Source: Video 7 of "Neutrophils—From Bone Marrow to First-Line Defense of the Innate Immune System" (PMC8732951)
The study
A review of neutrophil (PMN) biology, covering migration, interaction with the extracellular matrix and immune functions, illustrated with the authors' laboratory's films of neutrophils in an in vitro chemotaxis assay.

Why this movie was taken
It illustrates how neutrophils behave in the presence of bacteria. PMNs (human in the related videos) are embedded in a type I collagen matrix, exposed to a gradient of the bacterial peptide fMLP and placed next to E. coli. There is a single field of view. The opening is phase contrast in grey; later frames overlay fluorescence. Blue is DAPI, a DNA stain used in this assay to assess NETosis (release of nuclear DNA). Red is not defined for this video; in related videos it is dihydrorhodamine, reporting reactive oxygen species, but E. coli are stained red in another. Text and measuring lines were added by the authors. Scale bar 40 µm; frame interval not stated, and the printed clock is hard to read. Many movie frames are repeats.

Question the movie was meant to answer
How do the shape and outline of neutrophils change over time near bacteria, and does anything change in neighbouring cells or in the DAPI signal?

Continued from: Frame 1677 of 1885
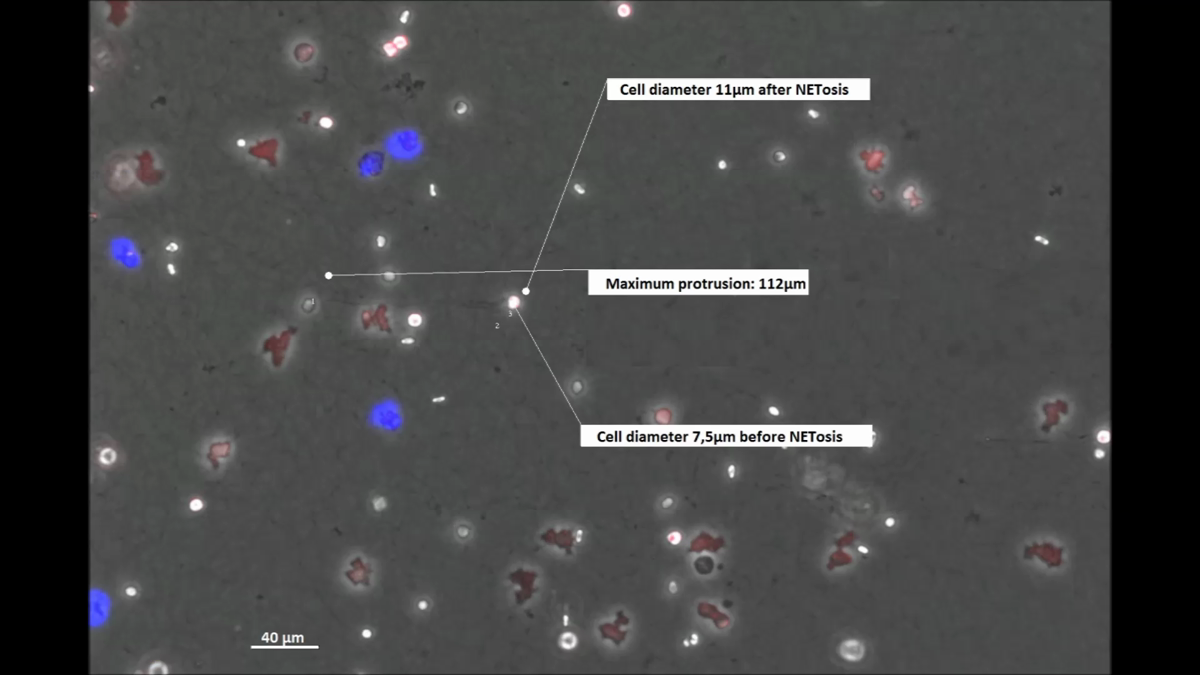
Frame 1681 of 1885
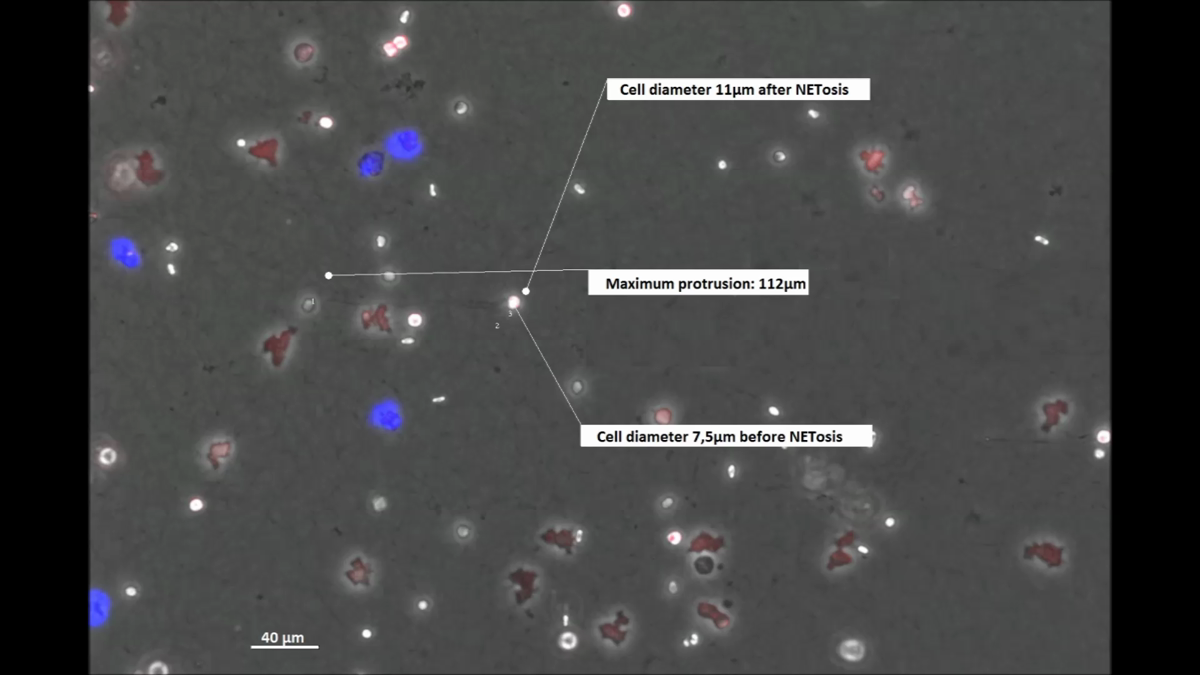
No neutrophil visibly changes state. The ragged, red-labelled cells keep every projection, the tailed cell holds its outline, and the DAPI-bright cells neither spread nor gain neighbours. Even the loosely held round bodies and rods, which drifted by several micrometres elsewhere in the recording, stay in place. This is therefore probably a held image for reading the authors' labels, and the stillness says nothing about whether cell movement or chromatin swelling has stopped.

The labelled cell is about 7–8 µm across here, matching the authors' value before NETosis, so the 11 µm state belongs to a later time. Their 112 µm span agrees with the roughly 114 µm strands described earlier. Other small, bright round bodies also carry some red at their rims, so red alone does not tell whether the strand-forming cell is a neutrophil.

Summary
Neutrophils in collagen sense fMLP through formyl peptide receptors and normally use actin to change shape and crawl. In this movie they mostly reshape in place and then die one by one. The clips replay one recording at different magnifications, so deaths recur and must not be counted twice. At about 1 h 02 min on the recording clock, most are ragged. Over the next 1 h 50 min, many withdraw their projections, round up or form lobes for minutes to tens of minutes, then lose their halo within a minute or two. Cortical actin is probably lost first, as in NETosis studied elsewhere (PMC7502743), and the membrane fails later. DAPI appears at the time of collapse or shortly afterward and takes several minutes to fill in: in one enlarged cell that ruptures at about 1 h 31 min it levels off after about 6 minutes, and in its neighbour it is still rising after 6. Chromatin typically forms a cloud about 20 µm across that then stays put. The tailed neutrophil survives throughout.

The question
The movie answers this partly. The change in outline is clear: ragged cells become smooth, then granular remnants, often with a pale cap (frames 1–217, 265, 477–513). DAPI rises after membranes fail (frames 529–753, 769–981, 1161–1461), although some collapsed cells stain only weakly by frame 1673. Neighbours die on separate schedules, with no visible wave of death, so shared exposure and cell-by-cell triggers fit better than contact spread. NETosis is plausible, but no DAPI-positive threads are seen and other lytic death remains possible. The role of E. coli is not shown: bacteria are not clearly identified, no engulfment is seen, and there is no bacteria-free control.

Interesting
1. Bright round bodies in at least two places send out long, DAPI-negative strands, one spanning 40 µm within about 1.8 minutes and another growing at roughly 9 µm per minute to about 114 µm. Neutrophils exposed to E. coli can extend DNA-free cytonemes of similar length (PMC3736131), so this is plausible (moderate confidence that they are not NETs; low on identity). Membrane dye, a neutrophil marker and labelled bacteria would test this.

2. Optical collapse and DNA staining separate: several cells fail before DAPI rises, while two late remnants stain weakly or not clearly. As those two fail, a faint haze in the DAPI channel spreads tens of micrometres into the gel and fades (frames 1593–1649), unlike the confined clouds. Cells may differ in chromatin decondensation or in mode of death (moderate confidence that the haze is real; low on what it contains). Citrullinated histone and elastase staining, DNase, and PAD4, elastase or gasdermin D inhibition could test this.

3. Red label fills several ragged cells before death but is sparse in DAPI-positive ones. Oxidant production may precede rupture, with the product then leaking or being masked (low confidence, because the dye is undefined). Single-channel tracking with NADPH oxidase inhibition would test it.

